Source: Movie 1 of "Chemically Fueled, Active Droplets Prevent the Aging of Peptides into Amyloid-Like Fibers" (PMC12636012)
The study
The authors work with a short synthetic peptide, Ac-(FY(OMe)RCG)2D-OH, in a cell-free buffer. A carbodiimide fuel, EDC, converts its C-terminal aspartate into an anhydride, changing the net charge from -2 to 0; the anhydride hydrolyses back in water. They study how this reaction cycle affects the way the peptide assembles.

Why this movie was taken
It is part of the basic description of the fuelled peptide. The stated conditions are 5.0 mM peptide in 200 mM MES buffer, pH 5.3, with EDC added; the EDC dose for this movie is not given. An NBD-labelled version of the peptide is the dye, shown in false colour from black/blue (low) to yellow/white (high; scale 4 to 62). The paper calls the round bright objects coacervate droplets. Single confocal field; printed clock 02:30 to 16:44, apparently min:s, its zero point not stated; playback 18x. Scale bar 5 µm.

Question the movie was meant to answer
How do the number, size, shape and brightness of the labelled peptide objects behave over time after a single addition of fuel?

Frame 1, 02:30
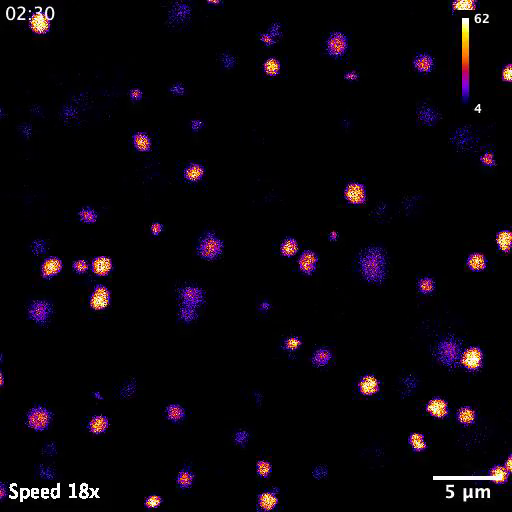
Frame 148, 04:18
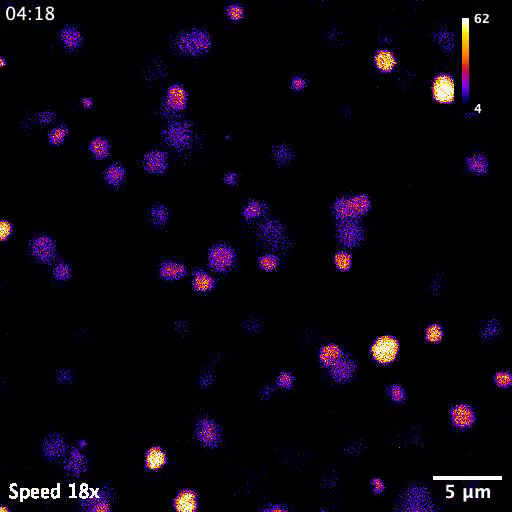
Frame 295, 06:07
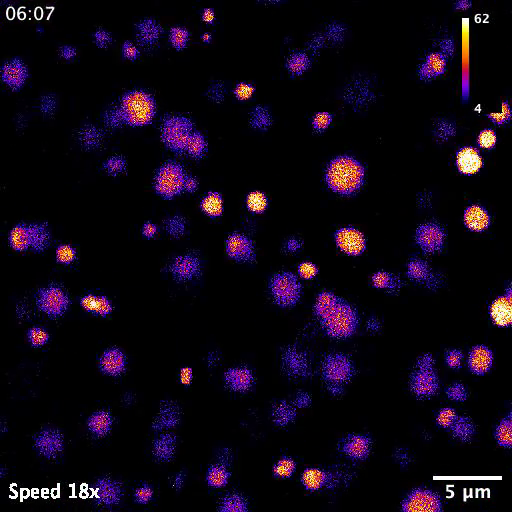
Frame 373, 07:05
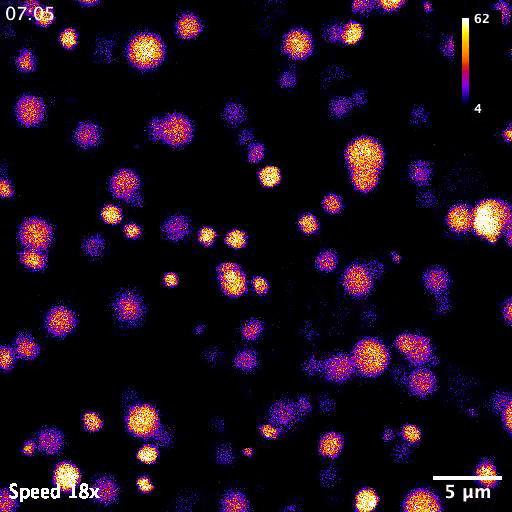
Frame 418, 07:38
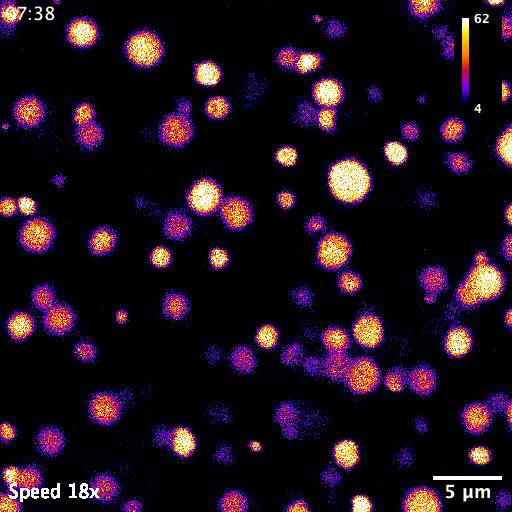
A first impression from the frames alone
Free droplets get brighter over the whole run, and the smallest late survivors still saturate while the dense phase disappears. Seen: at 02:30-04:18 free droplets of 1-1.5 µm mostly show yellow-to-orange levels with noise. By 09:00-11:20 many saturate, and at 15:07-16:44 droplets of about 1 µm or less are almost uniformly saturated. Fixed droplets of equal or larger size in the same frames stay well below saturation. Small bodies should look dimmer from blur, so optics predicts the opposite trend. Inference: the survivors may become denser or less hydrated, the NBD-peptide may be enriched because the dye-bearing peptide dissolves last, or NBD (known to be brighter in less polar surroundings) may report a more hydrophobic interior. Disulfide formation between the cysteines could also compact them. Droplets that spend little time in the imaged plane would also avoid bleaching, but that explains a lack of dimming, not brightening.

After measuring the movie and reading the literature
Last free droplets glow brighter as they dissolve
In one movie of fuelled peptide droplets, many of the last free-floating droplets glow clearly brighter than any free droplet of the same size did at the start, possibly because the added dye crowds into ever less droplet material, while droplets stuck in the imaged plane fade.

What could not be tested comes first. There is one recording, clipped for display, with no z-stack, no laser record and no partition coefficient for the labelled peptide. The cause is therefore inferred.

What is seen is firm within this field. I converted colours to display values and sorted 17,709 detections into free and fixed. Among free droplets 1.0-1.4 um across, 0 of 655 linked tracks were ever clipped in the first three minutes and 42 of 95 were in the last two. The median core rises from 33 to the display ceiling of 60. Allowing for clipping, the upper decile rises from 50 to at least 95; a sham-clip control shows this method reads about 10% high, so I claim about 1.7-fold or more.

Several results narrow the claim. Objects below 0.7 um seldom saturate (1 of 25 and 3 of 22), and about a fifth of late 1.0-1.4 um droplets remain dim. Fixed droplets brighten too, until about 9-11 min, before fading. My sharp-edge comparison proved biased by clipping and is set aside.

Focus explains part of the fixed-droplet behaviour: fixed sites dip and recover together, small ones most, while the free ceiling does not dip. Gain looks steady to 13:30. Laser power is untested; the late opposite trends argue against it, though bleaching could mask a rise.

Fixed droplets probably bleach. In the FRAP movie, stationary regions outside the bleached spot lose 33-45% in 135 s, and diffusion inside droplets is slow. But of the fixed sites followed, only some keep their size while fading, so dissolution and focus contribute.

For free droplets the plainest account is that a trace dye concentrates as dense phase falls from 0.45% of the volume to almost nothing (Fig. S11): up to 1.5-fold at K=116, 1.9-fold at K=200. A drier interior that brightens NBD, or later exit of labelled peptide, remain open. Disulfides are unlikely, because Fig. 1 draws the C residues as sulfonates.

The paper reports number, volume, turbidity and FRAP, not brightness through the cycle. The nearest paper, PMC7560875, plots intensity in the same laboratory's fuelled RNA droplets and finds it falling; PMC13031873 says partitioning depends on growth or dissolution. What is left as new is the rising sign for NBD-peptide in this simple coacervate, in one movie. Unclipped z-stacks with NBD lifetime and an inert tracer would decide it.

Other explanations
B. NBD reports a drier, more hydrophobic or denser interior (about 20%). For: NBD brightens in less polar surroundings (established knowledge, not tested); late bright objects slightly less round, axis ratio 0.87 -> 0.81, which motion or noise could cause. Against: nothing separates concentration from quantum yield.
C. Labelled peptide (NBD replaces acetyl) leaves or hydrolyses later than unlabelled (about 15%). Untested.
D. Laser power raised (about 7%). Cannot be tested from noise. Against: fixed droplets return to 1.05x at 660 s and then fall while free ones rise; but bleaching could mask a power rise.
E. Focus or selection of survivors as full cause (about 8%). For: a few objects dominate late, some remain dim. Against: 0 of 655 early tracks ever reached the level 42 of 95 reach late, within one size class. The sharpness-matched test is weakened by clipping.
F. Disulfide compaction: unlikely (<2%). Fig. 1 draws the "C" residues as sulfonates, SO3-, with no free thiol.

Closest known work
Nearest: PMC7560875 (opened, passages). Same laboratory, carbodiimide-fuelled peptide-RNA droplets; droplet intensity plotted over the cycle and it FALLS in dynamic droplets, unchanged in metastable ones. Differs: complex coacervate, Cy3-A15 on RNA. Left as new: the opposite sign, for NBD-peptide in a simple coacervate.
PMC13031873 (opened, passages): says partitioning "strongly depends on whether a droplet is dissolving or growing" (its Fig. S5 not seen, direction unknown). Reduces novelty.
PMC9400878 (opened, passages): single-droplet volumes; more anhydride gives denser phase; no rise in brightness in passages read.
PMC9828839 (opened, passages): NBD-peptide profile and vacuoles in fuelled droplets; no such time course seen.
PMC13485242 (opened, passages): some droplets dissolve by shrinking, others via vacuoles.
PMC11733949 (opened, passages): destabilised condensates may swell or shrink, and intensity may mislead through quantum yield.

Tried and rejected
Gain change: steady variance/mean to 810 s, thin later. Focus as whole cause: fixed sites breathe together, free ceiling does not dip. Size mix: rise holds within classes. Own sharp-edge matching: withdrawn as independent evidence because clipping sharpens edges. Own 1.8-2x figure: lowered to about 1.7x because the estimator reads 10% high. "Smallest saturate": rejected below 0.7 um. First Movie 2 bleaching test on summed RGB looked flat; the sum is not monotonic, redone in a check. Disulfides: against Fig. 1. Literature searches for brightening during dissolution and tracer mass balance: no direct match.

